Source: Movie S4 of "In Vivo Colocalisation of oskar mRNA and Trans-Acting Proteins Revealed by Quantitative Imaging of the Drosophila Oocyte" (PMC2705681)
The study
The authors image endogenous oskar mRNA, the Drosophila posterior determinant, in living egg chambers, and ask how it behaves in the nurse cells and oocyte and how it relates to proteins such as Staufen.

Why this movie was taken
It is part of the basic description of oskar mRNA, viewed over the whole egg chamber (nurse cells joined to the oocyte by ring canals). It is a single greyscale panel. The signal comes from microinjected molecular beacons, hairpin probes that fluoresce on binding oskar mRNA; unbound probe can add background. The related figure describes a stage 9 chamber, Cy5 beacons injected into nurse cells, 18 slices of 1.2 µm and 20 min of imaging, posterior to the right; it is unsure whether all of this applies here. Genotype is not stated for this movie, presumably wild type. No clock or scale bar is visible in the frames supplied. The opening title text and the red and white arrows were added by the authors.

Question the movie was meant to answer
Where in the egg chamber is the oskar mRNA signal seen, in what form, and does it move or change over time?

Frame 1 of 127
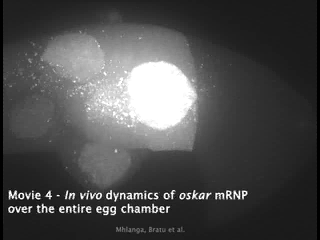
This is a Drosophila egg chamber, in which polyploid nurse cells feed a single oocyte through ring canals. Nurse-cell nuclei transcribe oskar; the RNA is exported, packaged with proteins into mRNPs and passed to the oocyte. From other work, dynein carries it into the oocyte, and kinesin-1, with Staufen, brings it to the posterior pole, where Oskar protein organises germ plasm and so specifies germ cells and abdomen. The beacons test where endogenous oskar RNA lies along this route and whether it moves.

The route is loaded unevenly now. The nurse cell bordering the oocyte is probably the injected one: its cytoplasm glows diffusely up to a sharp boundary with the oocyte, and its nucleus is saturated. Molecular beacons readily collect and open non-specifically in nuclei (PMC7702005), so that intensity cannot be read as transcript amount. Dimmer neighbouring nuclei suggest some probe has spread through ring canals. The more informative signal is the discrete cytoplasmic puncta, probably oskar mRNPs, crowded on the anterior side of the bright nucleus, extending into more anterior nurse cells and dotting the rim of a neighbouring nucleus. About a dozen puncta already lie inside the oocyte, grouped behind the border next to the bright nucleus, as expected if mRNPs have been passing from this cell; the posterior shows no clear accumulation. One frame cannot show direction of travel.

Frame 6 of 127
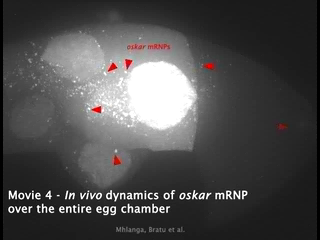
The egg chamber shows no movement here: every punctum, in the nurse cells and in the oocyte, keeps its place. Because even the crowded particles show no jitter, this is probably a held opening image, so it cannot be taken as evidence that oskar mRNPs are anchored or stalled.

The authors' arrows do identify the particles as oskar mRNPs, and they mark them along the whole route: in the cytoplasm beside the saturated nucleus, near neighbouring nurse-cell nuclei, and just inside the oocyte's anterior border. One arrow points toward the posterior pole, where a very faint patch is barely above background. My earlier note should therefore allow for a weak posterior signal, possibly a little beacon-bound oskar already at its destination. If so, labelled RNA is still mostly in the nurse cells, as expected when probe is injected there and must travel with its target, though dim signal deep in the oocyte may be under-detected.

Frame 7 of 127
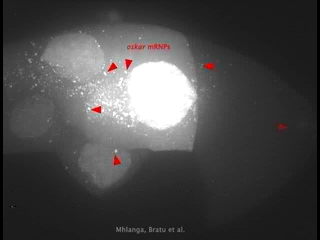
The egg chamber still shows no movement: the crowded mRNPs beside the saturated nucleus, the sparse ones in neighbouring nurse cells and those inside the oocyte's anterior border all keep their places. The image is probably still held, so this says nothing about whether oskar particles are anchored or travelling.

With the title gone, the outer end of one dimly labelled nurse cell is visible. Its nucleus carries a weak diffuse signal, and only a few isolated puncta lie in the thin cytoplasm around it, unlike the crowd in the probable donor cell. That contrast probably reflects how little beacon has reached this cell rather than less oskar RNA, since every nurse cell is expected to transcribe the gene. The bright punctum the authors mark here overlaps the nuclear edge. It could be an mRNP just outside the envelope, perhaps recently exported, or one lying above or below the nucleus if this is a projection of several slices.

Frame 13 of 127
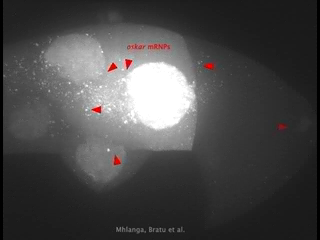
The egg chamber is now visibly changing, which supports reading the opening frames as held. The mRNPs beside the saturated nucleus rearrange rather than shift as a block: some disappear and others appear, while the number of resolved particles hardly changes and the diffuse glow around them falls slightly. Motor-driven runs, cytoplasmic flow and exchange with other focal depths could all contribute, and nothing shows RNA leaving the cell.

Inside the oocyte, puncta become a little more numerous behind the anterior border and reach deeper, spreading as a loose fan from the stretch of border that faces the donor nucleus. This fits delivery from that cell, probably through a ring canal there, though no particle can be followed across. The posterior patch becomes clearer, to about a tenth above its surroundings, strengthening the case for some beacon-bound oskar at the pole; newly arriving probe, newly arriving RNA or a change of focus could each brighten it.

The isolated bright mRNP drifts steadily in the same direction as its nucleus, slightly farther, and stays over the nuclear margin. It is probably carried along with the cell, with no clear sign of an independent motor run.

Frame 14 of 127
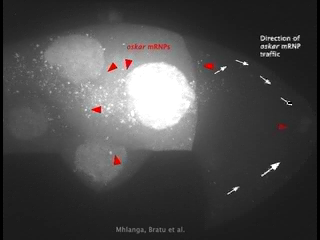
The egg chamber keeps its overall distribution, with mRNPs still crowded in the probable donor nurse cell and a fan of puncta behind the oocyte's anterior border. The authors' new arrows propose that, once inside the oocyte, oskar mRNPs travel along both lateral sides and converge on the posterior pole. A few faint puncta do lie near the lateral cortex, but none can be followed along that path, so the direction is the authors' interpretation of the whole sequence. From other work, kinesin-1 moves oskar on microtubules with only a slight posterior bias, about 57% of runs (PMC2585615), so individual mRNPs often go other ways, and flow may also contribute.

The posterior patch changes little in this single step, so beacon-bound oskar at the pole remains plausible. The isolated mRNP moves slightly across its nucleus's outline and dims while that nucleus barely moves, so passive carriage is now less certain.

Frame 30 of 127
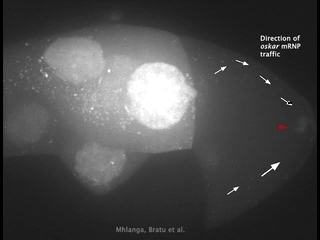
The posterior patch is brightening steadily: its contrast roughly doubles over this interval while the donor nucleus loses saturation. The oocyte's diffuse signal also rises, by about a fifth above background, so probe is reaching the oocyte; the patch gains proportionally more, as expected if beacons bind oskar RNA concentrated there. That could be new RNA arriving or free probe finding RNA already localised, and focus may add to it.

The fan of puncta inside the oocyte thins from about a dozen to a few, with a few scattered near the lateral cortex meanwhile. Onward transport, breakup or loss from focus could each explain this; none is followed along the proposed routes. A bright lobe on the donor nucleus's posterior side sits opposite the fan. In the authors' ring-canal movie a nurse-cell nucleus faces the canal in the same way, so a canal probably lies here. In the donor cell the mRNPs become only modestly fewer and finer.

The isolated mRNP crosses its nucleus's outline, travelling about a third of the nuclear width inward by frame 20 and later partly back, while the nucleus hardly moves. It therefore moves independently, either inside the nucleus or over its surface.

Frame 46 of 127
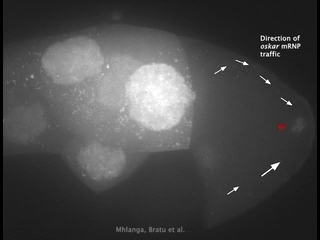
The donor nurse cell is losing its excess probe signal: its nucleus dims steadily enough for internal texture to show, and its cytoplasm contrasts less with the oocyte, while the neighbouring nuclei change little. Uniform bleaching alone explains that difference poorly, so probe is probably also spreading through ring canals, though saturation and focus limit the comparison.

The oskar mRNPs become markedly fewer in the donor's anterior field, where a dim, puncta-poor nucleus is now clearer, while small clusters remain beside the donor nucleus and puncta show along the oocyte border as the glare falls. The fan inside the oocyte is down to a few particles. Transport, bleaching or a change in focal depth could each contribute; no particle is seen crossing. The posterior lobe now looks grainy and dimmer than the nucleus, making material near a ring canal more plausible, but still unproven.

The posterior patch gains about half again in contrast as the donor dims. A rise against falling donor signal shows beacon signal accumulating at the patch, although it cannot tell arriving RNA from arriving probe, and focus may help. The patch looks like a small cloud just inside the pole rather than a cortical crescent. A second, fainter cloud has brightened inside the oocyte's anterior border, where the donor cell meets its dark neighbour.

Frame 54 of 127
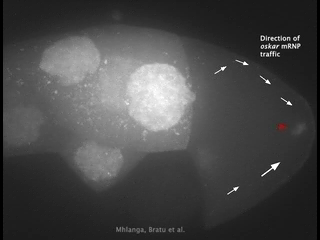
The labelled oskar mRNPs keep reorganising inside the donor nurse cell rather than leaving it in a visible stream. On the anterior side of its nucleus, a loose group of particles gives way to a compact, bright cluster held against the nuclear edge, while other puncta beside the nucleus regroup into a short irregular string. mRNPs may be gathering on perinuclear microtubules or in nuage-like material, but overlap at different depths could give the same picture.

Puncta along the oocyte border do not build up and become sparse near the cell's corner, giving no sign of net movement toward the oocyte. None is seen crossing or travelling along the lateral routes.

Two neighbouring nuclei shift slightly anteriorly, and one changes outline, while the donor nucleus hardly moves, so cell movement or refocusing adds to particle displacement. The posterior patch becomes smaller and elongated and gains only about a tenth in contrast, so its earlier rise is levelling off. Retained but mobile RNA would fit, and so would a nearly filled set of probe-binding sites.

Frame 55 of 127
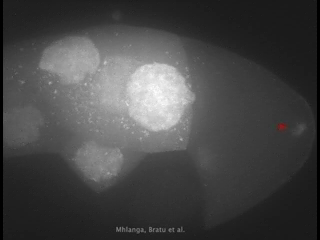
The oskar mRNPs in the donor nurse cell are still reshuffling locally. The short string beside the nucleus has already broken into separate puncta, so it was probably a chance overlap or a brief encounter rather than a stable assembly, while the compact cluster against the anterior nuclear edge persists. Particles change too much in one step to be matched individually, so motor runs, flow and depth changes remain unresolved. The dim nucleus beside the donor nucleus is also better outlined, pointing to some refocusing.

With the arrows gone, the oocyte shows a few very faint specks near its lateral cortex, beyond the small group by the anterior border. If these are mRNPs, oskar is present along one proposed route, but sparsely. Some lie where arrows had been, so their appearance is not evidence of arrival, and direction remains unproven.

The posterior patch keeps its place and brightness, consistent with retention but showing no accumulation.

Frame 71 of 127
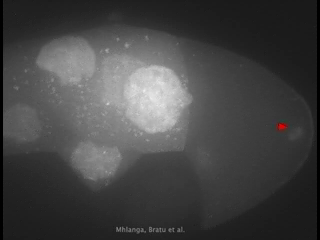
The donor nurse cell now shows a few large oskar particles on the outer side of the dim nucleus. A single bright punctum is there first; others join it, and the series then extends outward and toward the oocyte while the finer mRNPs beneath thin. This could be directed transport or flow of mRNP clusters along the cell's periphery, but particles entering focus would look similar. None crosses into the oocyte. The compact cluster at the donor nucleus's anterior edge disappears early, so it was probably a transient grouping rather than a stable perinuclear anchor.

The authors' arrow now singles out the posterior patch as oskar's destination. The patch passes its peak, becoming broader and about a sixth weaker in contrast, and moves inward and sideways while the posterior rim stays put, so it is not simply carried with a drifting chamber. A loosely held cloud in moving ooplasm fits this. The diffuse oocyte signal stays up as the donor nucleus dims, so loss from the patch may be dispersal or defocus as well as bleaching. The posterior rim is clearer without forming an obvious oskar crescent, unlike the cortical crescent in the authors' stage 9 oocyte movie.

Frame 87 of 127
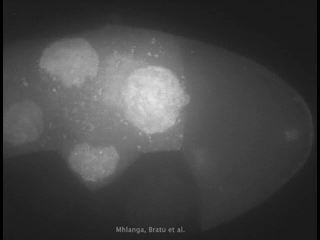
The donor nurse cell keeps its large oskar particles at its periphery rather than passing them on. The group on the outer side of the dim nucleus persists, regroups into small clusters and shifts slightly toward the oocyte border, then stays short of it. Such persistence makes a brief focal flash less likely for this group, though drift, flow and motor transport remain unresolved. Finer mRNPs anterior to the donor nucleus become fainter and fewer, while the dim nucleus blurs, so focus probably contributes.

Across the border, the oocyte holds a faint, grainy cloud throughout, partway along its anterior edge where the donor cell meets its dark neighbour. It could be oskar mRNPs retained near the anterior cortex, perhaps by another entry point. It is a poor match for the oocyte nucleus, which by this stage is held where the anterior and lateral membranes meet (PMC10814754) and, in the authors' stage 9 movie, fills as a sharply bounded disc. No stream links the cloud to the nurse cell.

The posterior patch fades slightly, then returns as a compact, grainy spot farther from the rim. A few loosely held mRNPs in the cytoplasm fit this better than a tightly anchored crescent; no further accumulation is seen.

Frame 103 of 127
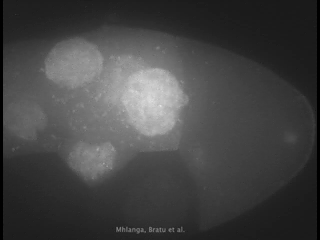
The donor nurse cell no longer keeps its large oskar particles at the periphery. The group on the outer side of the dim nucleus dwindles to one or two faint spots near where it stood, while fine puncta reappear along that nucleus's outer margin. The clusters may have dispersed or moved in depth; none is seen crossing into the oocyte. The large neighbouring nucleus anterior to them also changes from a scalloped to a smooth, round outline, so a shift in optical section probably contributes, and the persistence I stressed earlier was limited.

In contrast, one bright punctum stays at nearly the same place within the outline of the indented neighbouring nucleus, and fainter ones near its opposite edge become clearer again late on. These could be intranuclear RNA, perhaps oskar transcription sites, but mRNPs above or below the nucleus, or non-specific probe foci, would look the same.

The posterior patch keeps its position and contrast but turns from grainy to smooth and rounded, probably defocusing. This supports local retention without further accumulation.

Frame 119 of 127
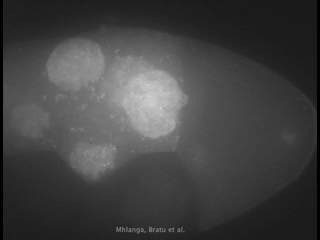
The nurse cells keep regrouping their oskar mRNPs locally instead of exporting them visibly. The scattered fine particles between the nuclei give way to fewer, larger clusters, mainly between the large neighbouring nucleus and the donor nucleus, with a short string nearer the indented nucleus. These last through several steps in the later part, so chance overlap explains them less well than the earlier string. mRNPs may be clumping or trapped in slow cytoplasm, although a change in optical section could still contribute.

The bright punctum in the indented nucleus fades out by about frame 115, while weaker ones nearer that nucleus's posterior side remain. The donor nucleus shows a similar spot that shifts slightly with it. Nuclear foci, perhaps oskar transcription sites or probe-rich bodies, remain possible, but the loss of the brightest one also fits an mRNP leaving the imaged depth.

In the oocyte, the cloud at the anterior border stays faint and the posterior patch turns dimmer and grainy again, remaining near the pole without gaining signal.

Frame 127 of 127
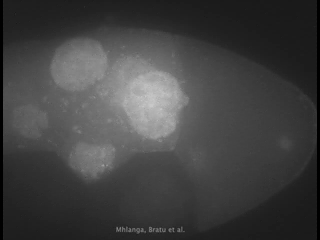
The oskar mRNPs in the nurse cells are still clustering locally. The short string near the indented nucleus shortens stepwise into a compact group without leaving its place, so its particles are probably held together or trapped in slow cytoplasm. The clusters nearer the donor nucleus turn fainter and more diffuse, which fits refocusing as well as dispersal. The indented nucleus keeps its remaining puncta but the donor nucleus loses its own, weakening my case for a stable nuclear focus there.

The posterior patch becomes compact and smoother and regains some contrast, drifting sideways and inward while the posterior rim stays nearly still. Cytoplasmic flow carrying a loosely held cloud of oskar mRNPs would explain this better than tight cortical anchoring, though focus still affects its shape.

Overall, labelled particles become scarce in the donor nurse cell and almost vanish from the oocyte's anterior, while diffuse probe fills the oocyte. The subcortical posterior patch gained signal in the first half, then held part of it while moving inward. The movie resolves neither ring-canal passage nor travel along the lateral routes, and it cannot say whether the patch's gain was arriving RNA or probe labelling RNA already there.

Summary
Nurse cells make oskar mRNA, package it into mRNPs and pass it through ring canals to the oocyte. From other work, dynein brings it in and kinesin-1, with Staufen, brings it to the posterior pole. No clock is shown, so times are frame numbers. Frames 1–7 are a held opening image, with crowded mRNPs beside the saturated nucleus of the probable injected cell and about a dozen puncta in the oocyte. By frame 13 the particles rearrange, and the oocyte puncta form a fan facing a lobe on the donor nucleus. The fan thins by frames 30–46 and is almost gone after 71. Meanwhile probe spreads: donor signal falls throughout, while diffuse oocyte signal rises by about 70% above background, most of it by frame 63. A small patch near the posterior pole roughly triples in contrast from frame 13 to 51–55, falls by about a quarter, then lasts to the end. Resolved donor-cell particles drop from about 60 to 13; large ones gather at the periphery around frames 69–87, dwindle by 103, and other clusters form between nuclei by 119–127. No visible stream links nurse cells to the patch.

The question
Partly answered. Beacon signal occurs as discrete cytoplasmic puncta, taken as oskar mRNPs, in nurse cells (frames 1, 13), as a fan of puncta behind the oocyte's anterior border (frames 8–25), and as a small subcortical posterior patch (frames 54, 87, 127). Diffuse nuclear signal probably includes much unbound or non-specific probe. The particles move and regroup, from many and fine to few and coarser. Beacon signal does accumulate at the patch in the first half, against a dimming donor, so uniform bleaching cannot explain it; focus may contribute, and probe labelling RNA already in place would look the same as new RNA arriving. The movie does not resolve passage through a ring canal or travel along the lateral routes drawn by the authors (frame 54). No control probe is shown.

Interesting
The posterior patch roughly doubles its distance from the rim between frames 54 and 127, whereas the authors' stage 9 oocyte movie shows a crescent tight against the cortex. Oskar mRNPs may be loosely held and carried by cytoplasmic flow, or a tilted posterior cap may be turning out of view. I am fairly sure of the drift and unsure of the cause. Imaging oskar-MS2 with Staufen and a membrane marker in 3D, with and without kinesin-driven flow, would test this.

The lobe on the donor nucleus faces the early fan of oocyte puncta and, from about frame 71, projects past the cell border. In the authors' ring-canal movie the nucleus faces the canal in the same way, so the nucleus may be pressing into a canal, although overlap in depth could look alike. My confidence is moderate that a canal lies there and low about the pressing. An actin or ring-canal marker would test it.

Nurse-cell particles change from many fine puncta to fewer, larger clusters. The mRNPs may be coalescing, perhaps because of beacon binding or injection stress, but bleaching, overlap or focus could mimic this. My confidence is low to moderate. Comparing oskar-MS2 in uninjected and beacon-injected chambers, with a control beacon, would separate these.

The border between nurse cells and oocyte shifts anteriorly by more than a tenth of the oocyte's length without the posterior rim following, and a faint cloud at that border moves with it. The oocyte may be enlarging, but tilt is possible; my confidence is low. The cloud lies partway along the border rather than in a corner, so it is probably not the oocyte nucleus. Membrane and nuclear markers with volume measurements would test both.

